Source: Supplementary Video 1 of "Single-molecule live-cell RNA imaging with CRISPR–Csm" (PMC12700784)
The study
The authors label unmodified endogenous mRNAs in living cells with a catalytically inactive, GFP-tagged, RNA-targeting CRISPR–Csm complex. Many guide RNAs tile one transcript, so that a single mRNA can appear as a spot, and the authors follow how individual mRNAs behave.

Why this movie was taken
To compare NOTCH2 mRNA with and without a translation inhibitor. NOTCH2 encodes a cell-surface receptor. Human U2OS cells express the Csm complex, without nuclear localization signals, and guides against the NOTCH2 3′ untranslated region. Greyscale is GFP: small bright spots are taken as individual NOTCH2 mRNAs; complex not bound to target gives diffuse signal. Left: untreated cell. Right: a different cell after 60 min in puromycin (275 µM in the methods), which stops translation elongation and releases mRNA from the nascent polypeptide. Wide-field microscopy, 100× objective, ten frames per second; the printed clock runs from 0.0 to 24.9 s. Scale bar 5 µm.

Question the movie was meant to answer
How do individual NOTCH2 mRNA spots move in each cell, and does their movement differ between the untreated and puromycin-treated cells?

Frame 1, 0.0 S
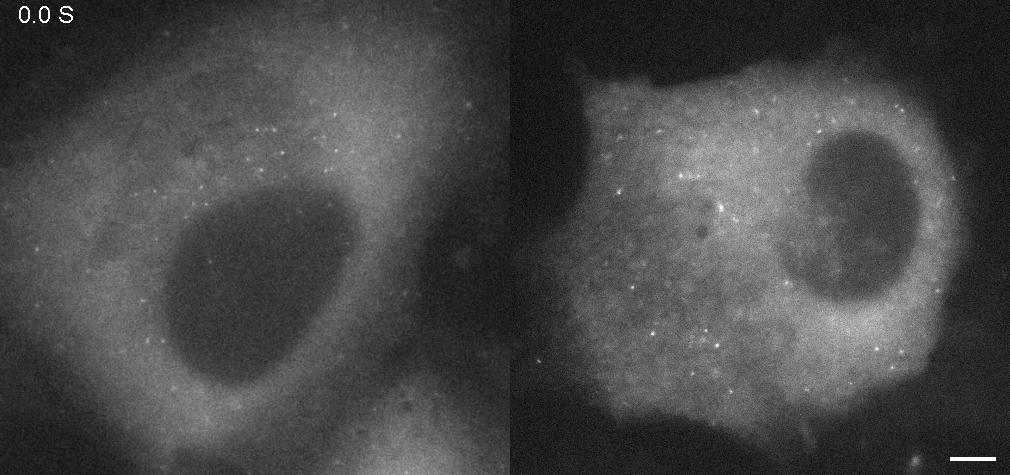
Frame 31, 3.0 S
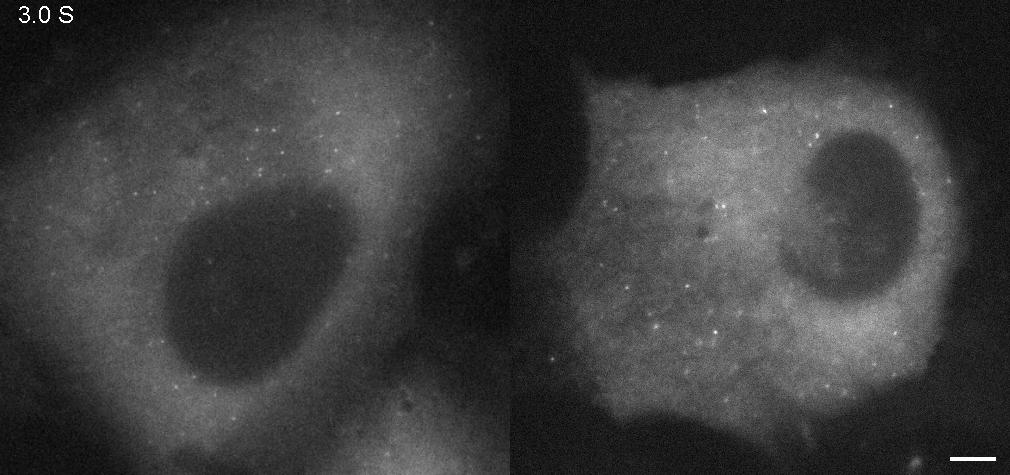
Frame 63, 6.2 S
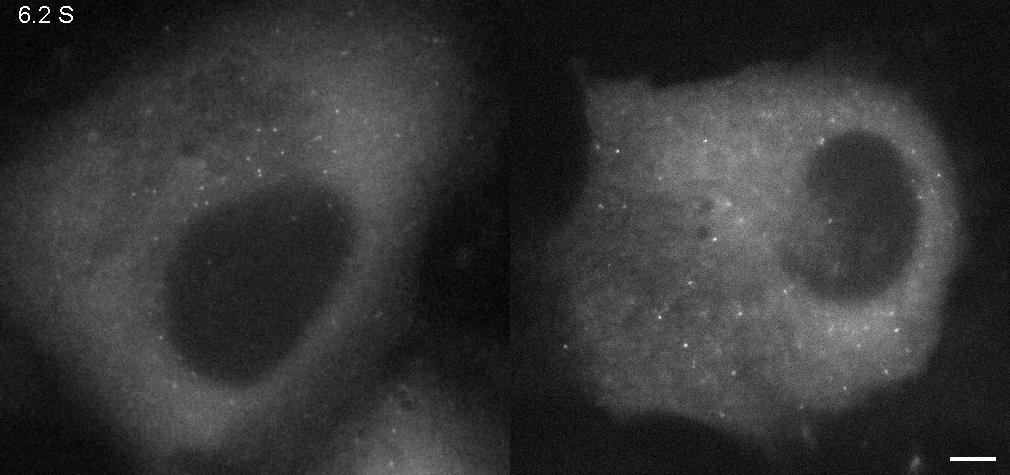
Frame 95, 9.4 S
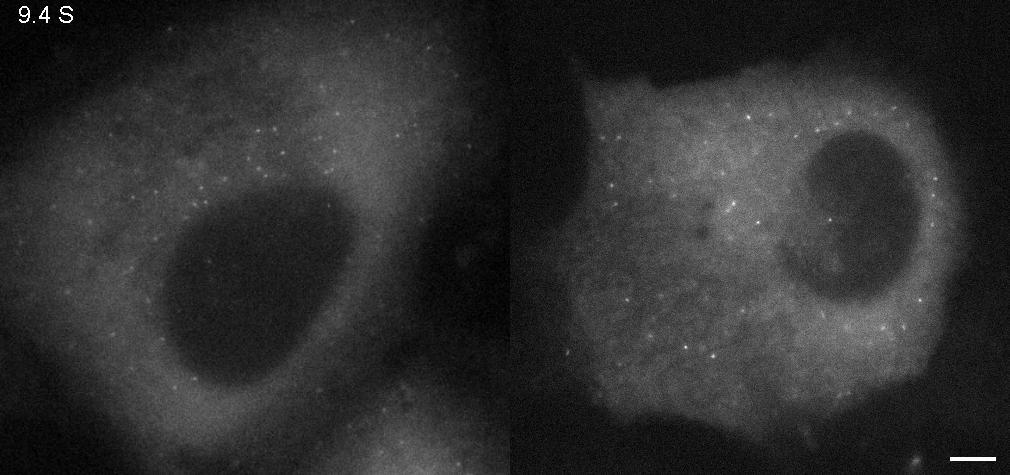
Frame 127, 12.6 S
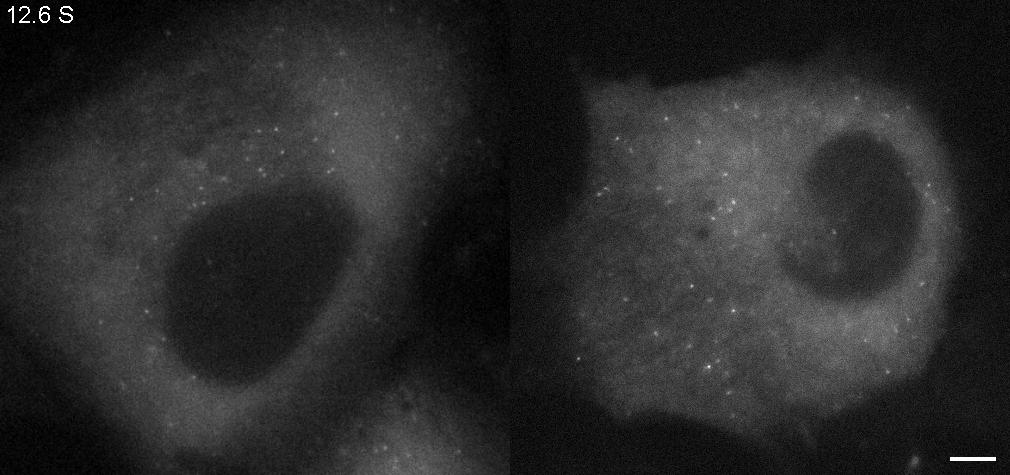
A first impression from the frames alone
A treated mRNA creeps smoothly toward the nucleus for about 8 s, then stays almost fixed for about 11 s. The notes call this spot held or confined, in separate windows. Followed across the close-ups, it instead seems to shift about 1.5 µm toward the nucleus between 0.7 and 8.5 s, roughly 0.2 µm/s, with little sideways movement. It is then seen within about 0.2 to 0.3 µm of one place until about 19.9 s. The dark bodies beside it keep their places, so stage drift or whole-cell flow is a poor explanation. Its steps in 0.7 s are mostly 0.1 to 0.3 µm, smoother than those of roaming neighbours. The mRNA may be carried by a slowly moving organelle or ER element that then stops, or slowly hauled and then docked. Slow diffusion followed by binding is the plain alternative, since a net shift of 1.5 µm in 8 s is within reach of diffusion. Early identity is uncertain because several spots share the cluster.

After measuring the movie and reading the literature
A slow treated mRNA drifts, lingers, then returns
In one puromycin-treated cell, one NOTCH2 mRNA spot moved about 1.5 µm toward the nucleus in about 8 s, lingered for about 11 s and then went most of the way back, which fits a slow random walk whose mobility changes, although being carried with its neighbours is not excluded.

What cannot be tested comes first. This is one spot in one cell, with no organelle marker and no other NOTCH2 movie, so mechanism and frequency stay open.

The track itself is seen clearly. One bright spot is followed through 250 frames. It shifts about 1.5 µm toward the nucleus by 8.8 s and stays within 0.32 µm of its mean position until about 20 s, while the nucleus stands still. Two corrections apply. The approach is hops and dwells, not a smooth creep. The stop is temporary: after about 19.5 s the spot returns about 1 µm.

Directed hauling is not shown. Creep steps are no more aligned than simulated diffusion (p 0.17 and 0.09), the first reader's own refuting condition. The test has good power only if background diffusion is slow, so a weak drift is not excluded. Across the cell 1 of 20 long tracks passes the persistence test at p<0.05, not this one. A change in behaviour is better supported: over the five diffusion coefficients tried, the hold and the excursion almost never occur together (p <=0.00025), though each alone is ordinary at some value, and both were picked after viewing. Temporary tethering is the simplest inference. Such uneven mobility is common: 8 of 20 long tracks here and 8 of 30 in the untreated cell, so it is not evidence for a puromycin effect.

The paper already reports a remaining slow pool (34% in this cell) and its diffusivity map shows a slow patch where, by my alignment, the spot held. The nearest opened paper, PMC12727531, finds about a fifth of secretome mRNAs slow after puromycin, and this track crosses its slow/mobile cut-off.

One lead goes against my preferred reading. Over frames 57-95 two neighbours moved 1.5-1.8 µm toward the nucleus while this spot moved 0.6 µm. Near pairs in this cell co-move (mean 0.34, 9 pairs) and untreated near pairs do not (-0.002, 49 pairs); the excess survives removing this episode (6 pairs, p 0.007). Against it, the pairs overlap, the cut was chosen after looking, this spot's own match is weak, its later neighbours do not co-move, and background shows no shift above 1 px (no positive control). A shared carrier therefore stays a rival at about one in three.

Verdict: movement confirmed with corrections; haul-and-dock not shown, slow diffusion with temporary holding partly supported; low interest.

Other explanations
1. Carried by a slowly moving ER or organelle element that stops and reverses, about 33%. For: over frames 57-95 neighbours 2.5 and 4.2 µm away moved 1.77 and 1.53 µm toward the nucleus, the target 0.60 µm. Near pairs (<5 µm) in the treated cell average velocity correlation 0.34 (n=9; far pairs -0.015, n=242; untreated near pairs -0.002, n=49). A null rotating whole tracks gives p 0.0003, and 0.007 without this episode (6 pairs, mean 0.21). Against: only nine pairs, not independent, in one cell, with the 5 µm cut chosen after looking; the target's own match is weak against time-shifted copies (fractions 0.26 and 0.03); its two later neighbours give 0.08 and 0.14; the dark bodies shift only 0.25 µm; masked background shifts at most 1 px, a test without a positive control.
2. Motor run then docking, about 5%. Against: 0.2 µm/s versus 1.3-1.5 µm/s for MAP1B runs; pauses, low persistence, return.
3. Constant-D diffusion, about 5%. Against: joint p <=0.00025, but post hoc.
4. Different mRNAs succeeding each other, or stage drift, about 2%. Against: continuous track, still nucleus.
A P-body or multi-mRNA granule is compatible with 1-3: brightness 2,496 against 930-3,100 for other spots.

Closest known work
PMC12727531 (passages opened) is nearest: U-2 OS secretome reporter mRNAs with an ER marker. Slow means MSD(1 s) <0.055 µm²; 79% exceed it after puromycin, so about 21% stay slow; mobile mRNAs join and leave the ER within seconds and non-translating ones move along it. Same: this hold is 0.027 and the creep 0.072, so one track crosses their cut-off. Left as new: endogenous NOTCH2, one molecule, and an unproven hint of neighbours moving together.
PMC9217131 (passages opened): XBP1 mRNA diffusion against ER co-localisation; no such track in the passages read.
Abstracts only: PMC3362647 and PMC4582399 (ribosome-independent ER retention), PMC6333918 (RNA on late endosomes in axons), PMC7326962 (viral RNPs hopping trap to trap).

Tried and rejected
Identity swap: rejected by continuous fits, kymograph and panels. Stage drift: rejected (5). Smooth creep: rejected by dwells and steps (7, 26). Permanent docking: rejected by the return (5, 7). Merger explaining the brighter hold: unlikely, integrated signal varies far less than peak (5, 10). Constant D: rejected jointly (38), but neither feature alone rejects it at every D; my earlier hold p of 0.0016 (7) depended on D 0.013. Puromycin-specific uneven mobility: rejected, 8 of 30 untreated tracks also show it (11). Co-motion caused only by this episode: not so, p 0.007 without it (38). Local background flow: inconclusive, no positive control (35); an unmasked estimate (22) included the spot and was discarded. Untested: ER, lysosome, microtubule and P-body markers, nocodazole, other treated cells.

